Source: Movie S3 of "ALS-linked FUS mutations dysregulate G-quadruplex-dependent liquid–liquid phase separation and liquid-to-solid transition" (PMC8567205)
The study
FUS is linked to the motor neuron disease ALS. It is known to form liquid-like protein condensates and is prone to aggregate. The authors purify full-length, tag-free human FUS (wild-type and ALS-linked mutants) from E. coli and use a test-tube system to study how RNAs that fold into G-quadruplexes (G4, stacked guanine tetrads) affect its physical state.

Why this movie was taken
It follows one wild-type reaction live. FUS (2 µM) was mixed with a G4-RNA from the CaMKIIα mRNA (2 µM), dropped onto a glass slide and recorded immediately, in real time, at 25 °C. Reactions of this series left out the plasmid DNA that the authors otherwise add to block nonspecific protein interactions. There are no cells. The paper describes these images as phase contrast; no fluorescent marker is mentioned, so light and dark are optical contrast only. Single field; no clock or scale bar is visible in the frames supplied, and the duration is not stated.

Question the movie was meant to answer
What do the bodies in a mixture of FUS and CaMKIIα G4-RNA look like just after mixing, and do their shape, contrast or arrangement change over time?

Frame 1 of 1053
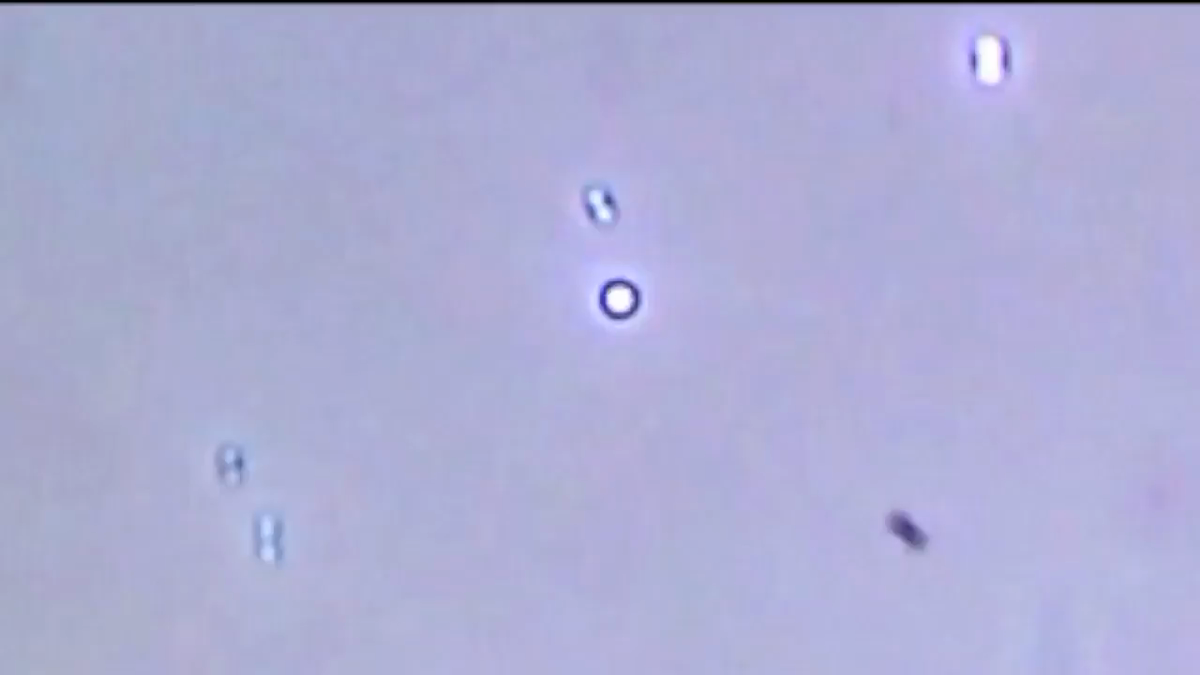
The system is one RNA-binding protein and one folded RNA in buffer, with no cells, membranes or energy supply, so any body here should come from molecular self-association. FUS carries a disordered, prion-like N-terminal domain that makes many weak contacts, while its RGG repeats and folded RNA-binding domains hold RNA. From other work, RGG regions can bind G-quadruplexes, so the CaMKIIα G4-RNA could bridge several FUS molecules and push them to condense even at 2 µM. FUS condensates can begin liquid and later harden. This movie asks which physical state the wild-type mixture adopts, and whether it changes.

At the start of the recording, compact bodies are already present, but few: about six, well separated in otherwise featureless solution. If they are FUS–RNA assemblies, they formed during mixing and mounting. One is round with a bright core and sharp dark rim, as expected of a liquid droplet rounded by surface tension. The others are elongated, some bright and one dark and rod-like. These could be paired droplets, solid-like particles, or bodies tilted or at other focal depths, which would also alter their contrast. Roundness alone does not prove fluidity; fusion and relaxation would be stronger evidence, and one frame cannot show them.

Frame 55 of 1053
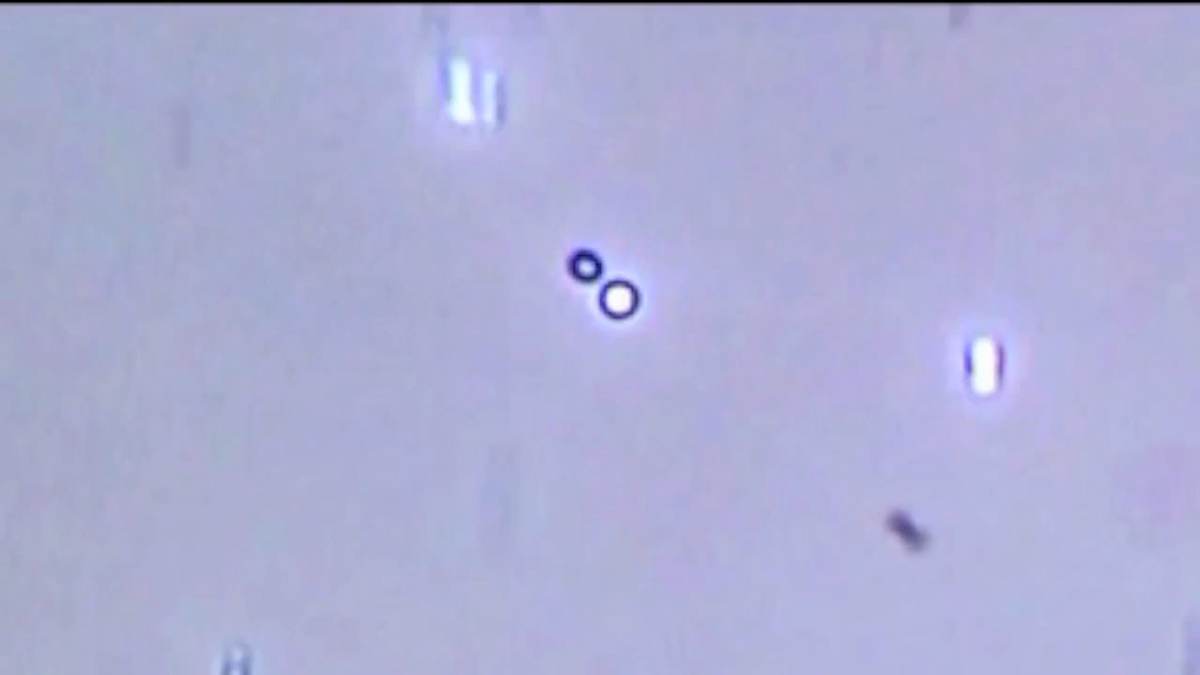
The FUS–RNA bodies are being carried by flow in the fresh drop, and one has come to rest beside the large round droplet and is already changing. Most drift the same way at different speeds, as expected if they ride at different heights above the glass, and new ones enter from upstream. The small body approaching the droplet stops about halfway through the interval. It then appears as a sharp, bright-cored ring, so the elongation of the moving bodies noted earlier was probably mostly motion blur, and several may be spherical droplets. The dark rod never moves, so it may be an attached particle, a doublet or debris.

The two rims almost touch on arrival, but they do not merge: the newcomer slips back until a clear gap separates them. Its dark rim meanwhile thickens and its bright core begins to shrink and dim, while the large droplet beside it keeps its core unchanged. A focus change would affect both, so the newcomer itself is probably altering, by spreading on the glass or by beginning to lose its liquid form. The large droplet jiggles slightly without drifting, so it is probably held loosely.

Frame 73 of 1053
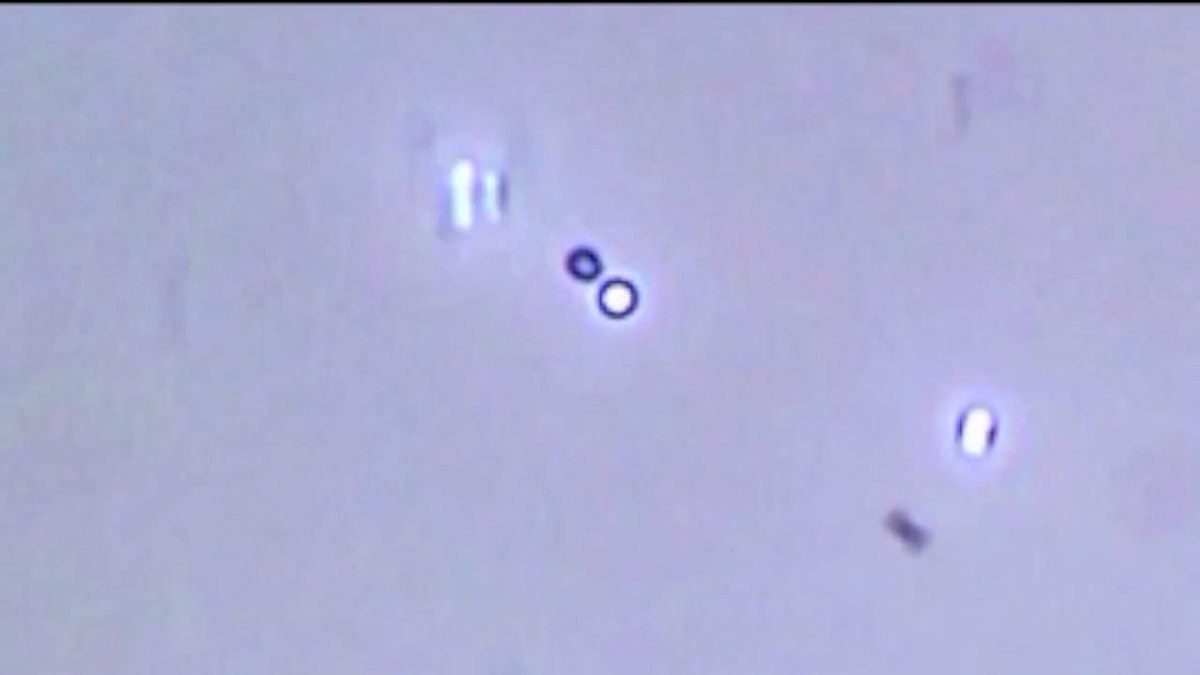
The small FUS–RNA droplet is losing its bright core rather than fusing with its neighbour. Its dark rim closes inward, the core shrinks by about 40% and turns from slightly brighter to slightly darker than the surrounding solution, and its outline broadens a little. The large droplet at its side keeps the same bright core and sharp rim throughout, so a focus change across the field cannot explain this. A bright core suits a smooth sphere that bends light like a lens; losing it while the outline widens suits a droplet that is flattening on the glass, turning into denser or rougher material, or both. The two bodies are separated by a visible gap, so their failure to fuse says nothing yet about fluidity.

Flow still carries the other bodies the same way. The side-by-side pair upstream travels faster than the single body near the dark rod and leaves a longer smear, which supports motion blur as the cause of their elongation. The paired bodies keep their spacing, so they are probably stuck together or riding at the same height. The dark rod remains fixed.

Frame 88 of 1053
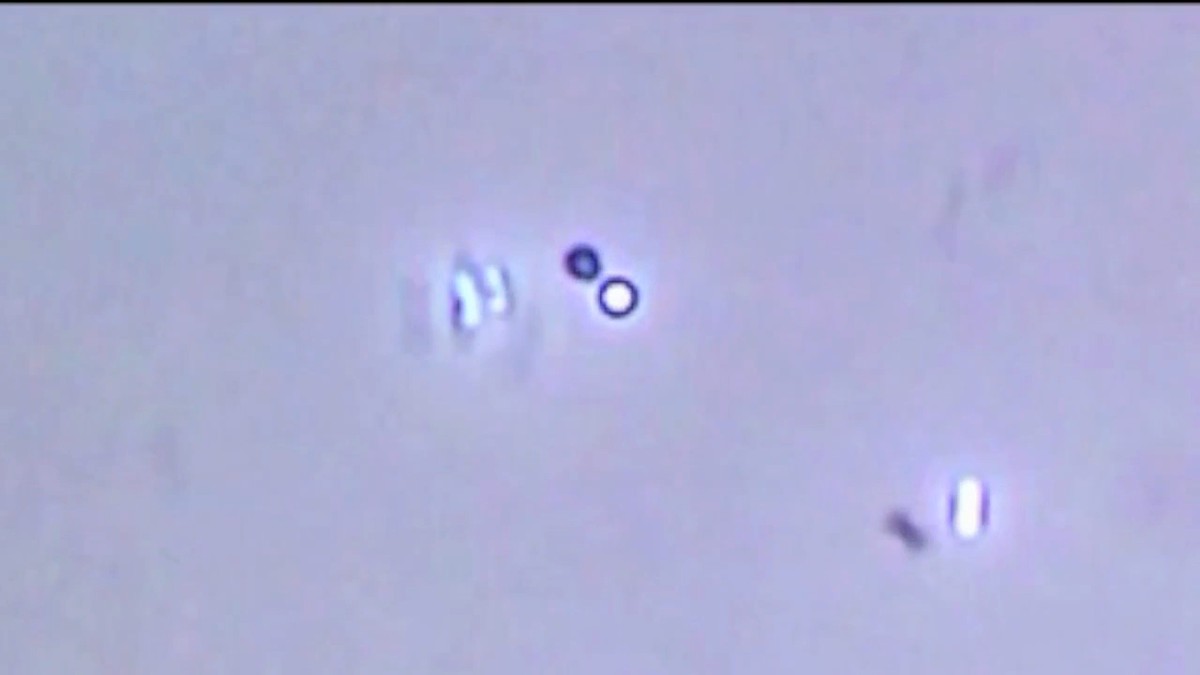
The small resting FUS–RNA droplet keeps collapsing: its core shrinks to roughly half of what was left and darkens steadily, and its outline is still broadening slightly. The large droplet beside it stays bright, round and sharp, so a field-wide focus change is excluded. The loss has run one way since landing, which bobbing in height would not produce, so a real change in the body's shape or material is more likely. Attachment to the glass is the obvious candidate trigger, since it landed as a bright sphere.

The pair and the single body keep drifting the same way. The pair is still faster, but the gap narrows as it slows slightly and the single body speeds up. Their smears shorten and lengthen to match, further support for motion blur. The pair keeps its spacing but looks fainter and more fringed, probably from defocus, a slight turn or overlap with faint neighbours. It passes the resting bodies without joining them, and the single body draws level with the fixed dark rod without visibly attaching.

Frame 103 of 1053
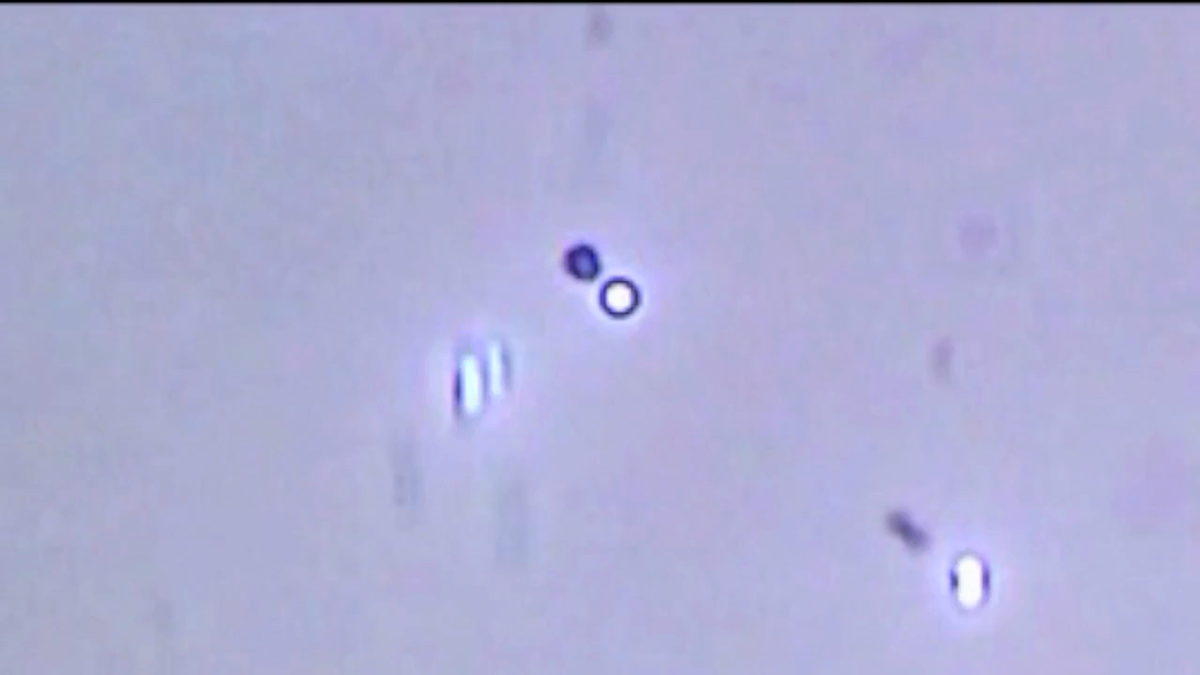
The small resting FUS–RNA droplet has now lost its bright core: the dark rim closes over it and leaves a uniformly dark body with a slightly less regular outline, larger than when it landed. Its neighbour remains a bright, round droplet, so two physical forms now lie side by side under the same conditions. A liquid-to-solid change fits the dark, irregular form; a droplet spreading flat on the glass would also lose its lens-like core.

The mixture also contains more bodies than the sharp ones suggest. Faint, blurred bodies that overlapped the drifting pair have pulled well ahead of it, covering roughly twice its distance. Much of the pair's fringed look probably came from these out-of-focus neighbours. Their blur and speed together fit bodies at another height, in faster-moving fluid, and more enter from upstream.

The pair is again two distinct streaks with similar spacing, still unfused. The single body has left the fixed dark rod behind without attaching.

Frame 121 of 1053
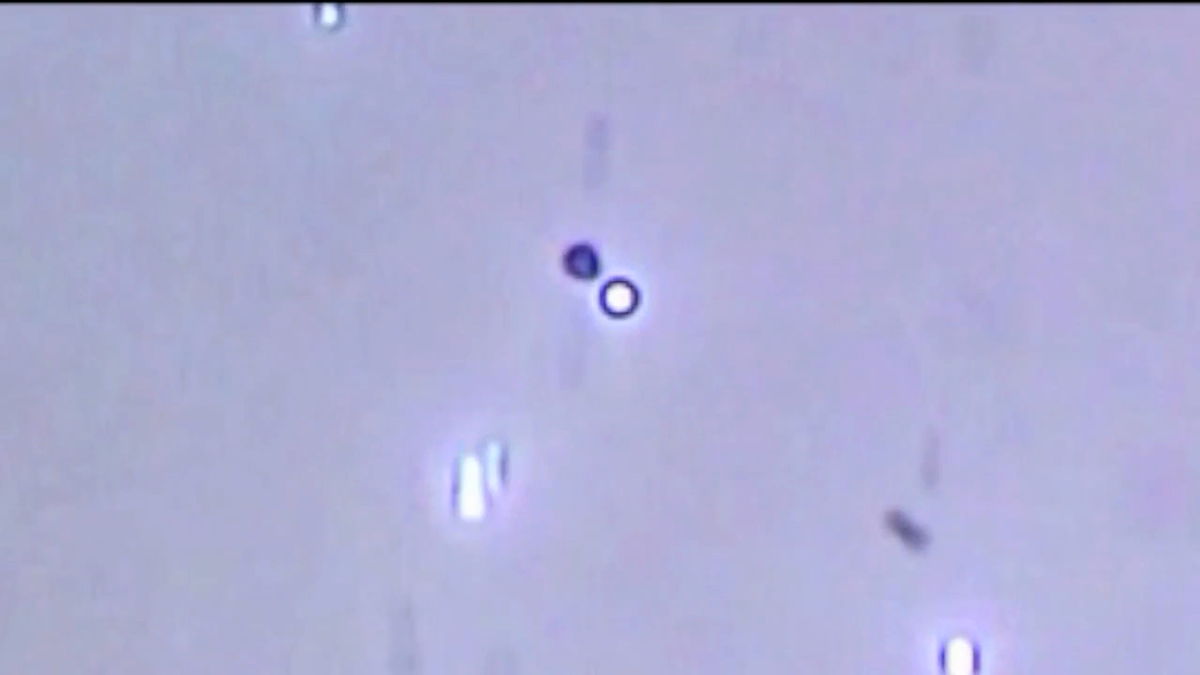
The small resting FUS–RNA body continues to darken and spread now that its core has closed, and its outline is no longer a clean circle. It lightens for a moment, when a faint body that was upstream appears to cross it and emerges downstream, then returns darker than before. The flicker is therefore overlap by a passer-by, on top of a change that runs one way. The large droplet keeps its bright core and sharp rim and is not dislodged. A clear gap still lies between the two, so fusion has not been tested.

Elsewhere the mixture remains a dilute set of separate assemblies in flow. The drifting pair keeps nearly the same spacing and still shows two streaks, although its leading body looks brighter, perhaps from a small change in height or orientation. The single body moves slightly more slowly and is now leaving the field. Faint bodies again outrun the pair, and a sharp, bright-cored one arrives from upstream, so flow alone can change the local count without new condensation.

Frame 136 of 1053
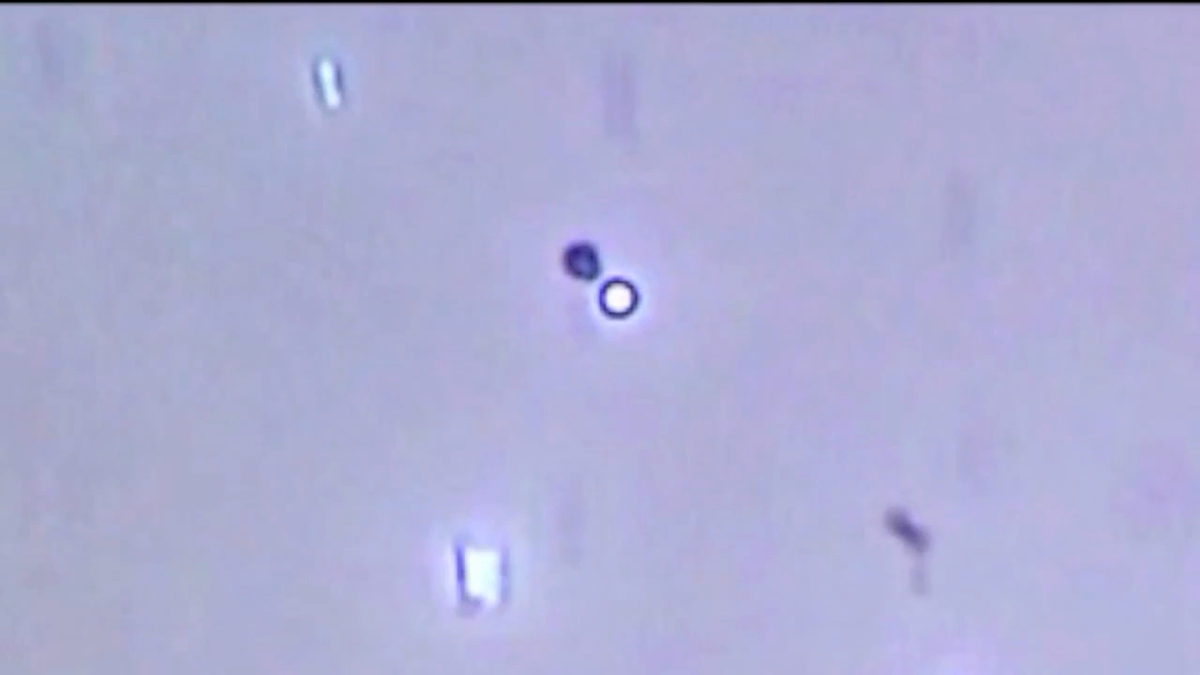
The drifting FUS–RNA pair offers the first possible sign of coalescence, but a turning doublet explains it at least as well. Its two streaks first overlap, then become one bright, broad block with a dark edge on each side. Its overall width barely changes while the trailing member seems to draw level with the leader. Complete fusion should instead give a narrower body that rounds up, so a stuck pair tumbling in sheared fluid is more likely, with motion blur and glare hiding the boundary. If it is turning, the two are probably attached, but attachment does not establish a liquid interior. A sharp view after it slows would be needed, and it is nearing the field edge.

A faint assembly crosses the fixed dark rod and emerges downstream, so the rod's brief branched outline is overlap, not growth. The single body has left and the upstream newcomer drifts in. The resting droplets keep separate rims, the small one still dark.

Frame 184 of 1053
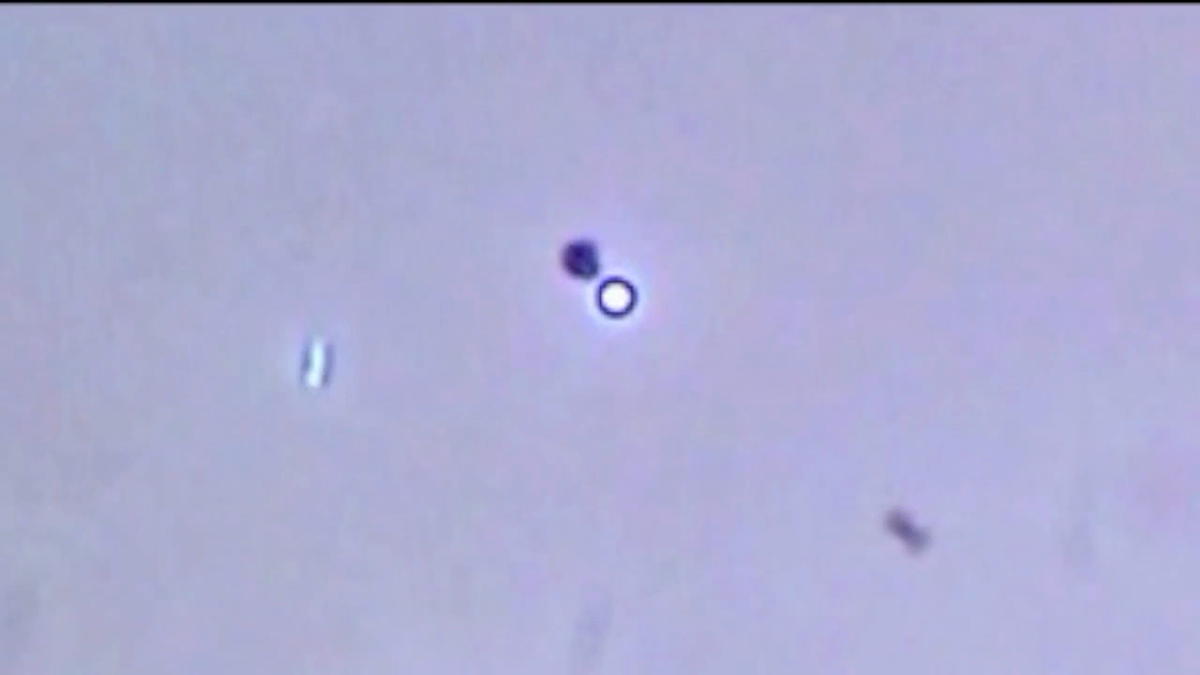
The FUS–RNA pair gives no support for coalescence. The broad bright block breaks back into two offset streaks before leaving the field, as expected of a doublet that turned or two bodies whose smears overlapped. Whether its members were attached remains open.

The assemblies continue to pass without interacting. One faint body nears the resting pair, seems to cross it and emerges downstream at nearly unchanged speed, strong evidence that it travels at another height. It moves almost twice as fast as the sharp newcomer. The newcomer's briefly two-part streak probably reflects motion during exposure rather than a second droplet.

The small resting body goes on darkening, more slowly now, and covers roughly 40% more area than when it landed. That looks like a collapse approaching completion: a bright sphere has become a dark, spread body, with no return toward its first form. The large droplet keeps its bright core and size, so resting on glass does not convert every droplet at the same rate. The drop looks emptier by the end as departures outpace arrivals, which reflects transport, not dissolution.

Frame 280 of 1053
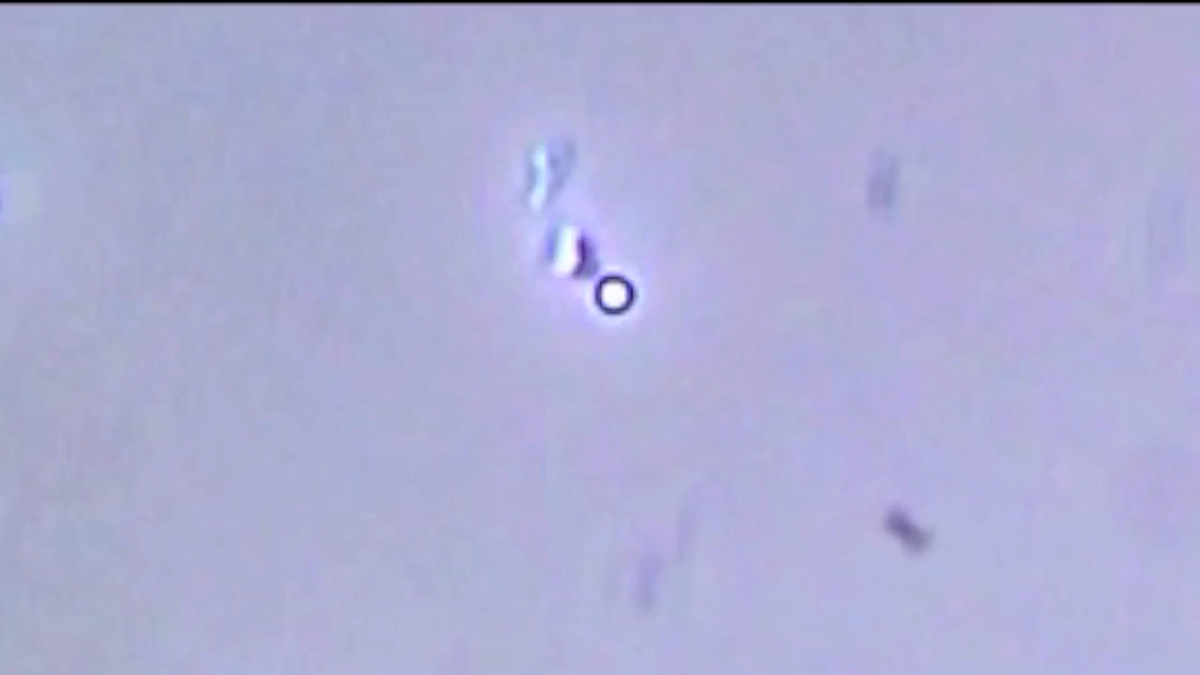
The large FUS–RNA droplet becomes more firmly held while its collapsed neighbour darkens a little further. Early in the interval the large droplet shifts by about a tenth of its width toward the neighbour and then almost stops jiggling, so the small thermal motion it showed before has been arrested, probably by a stronger bond to the glass. Its core and outline do not change. The small body ends darker and no more compact, so its conversion is still not reversing.

At the end a bright body from upstream lies over the small one. It comes at nearly constant speed, without the slowing that marked the earlier arrival, and part of the dark body is visible at its side. That fits passage at another height better than capture or fusion. A fainter, two-part body behind it moves faster and closes the gap.

The earlier newcomer briefly looks compact and nearly round before leaving, further support for blurred, roughly spherical bodies. Faint assemblies again outrun the sharp ones, and one pair passes undeflected.

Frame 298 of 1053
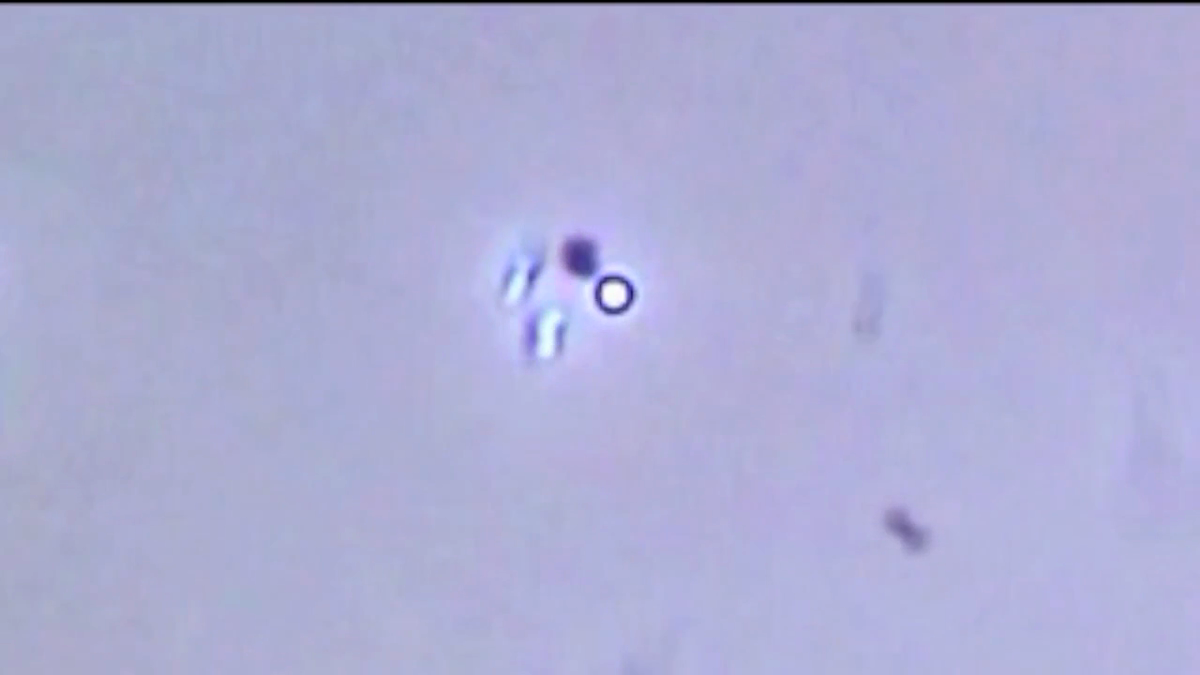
The bright FUS–RNA body is not captured: it clears the small resting droplet and continues downstream, leaving the droplet in place, round and dark, with no bridge or visible gain in size. The passing body covers nearly equal distances before and after the overlap. Real sticking should have slowed it or tugged the droplet, so it most likely passed at another height, although a brief non-adhesive graze cannot be excluded. The encounter therefore says little about whether the interiors are liquid or gel-like.

The two-part body behind it still moves about a quarter faster and draws closer, but the two remain clearly apart. Its two streaks become crisper, probably because it shifts toward focus. They may be a doublet, two neighbouring droplets or the bright and dark edges of one blurred body. The resting droplets keep distinct rims, the large one is unchanged, and the dark rod stays fixed. Nothing visibly fuses or grows.

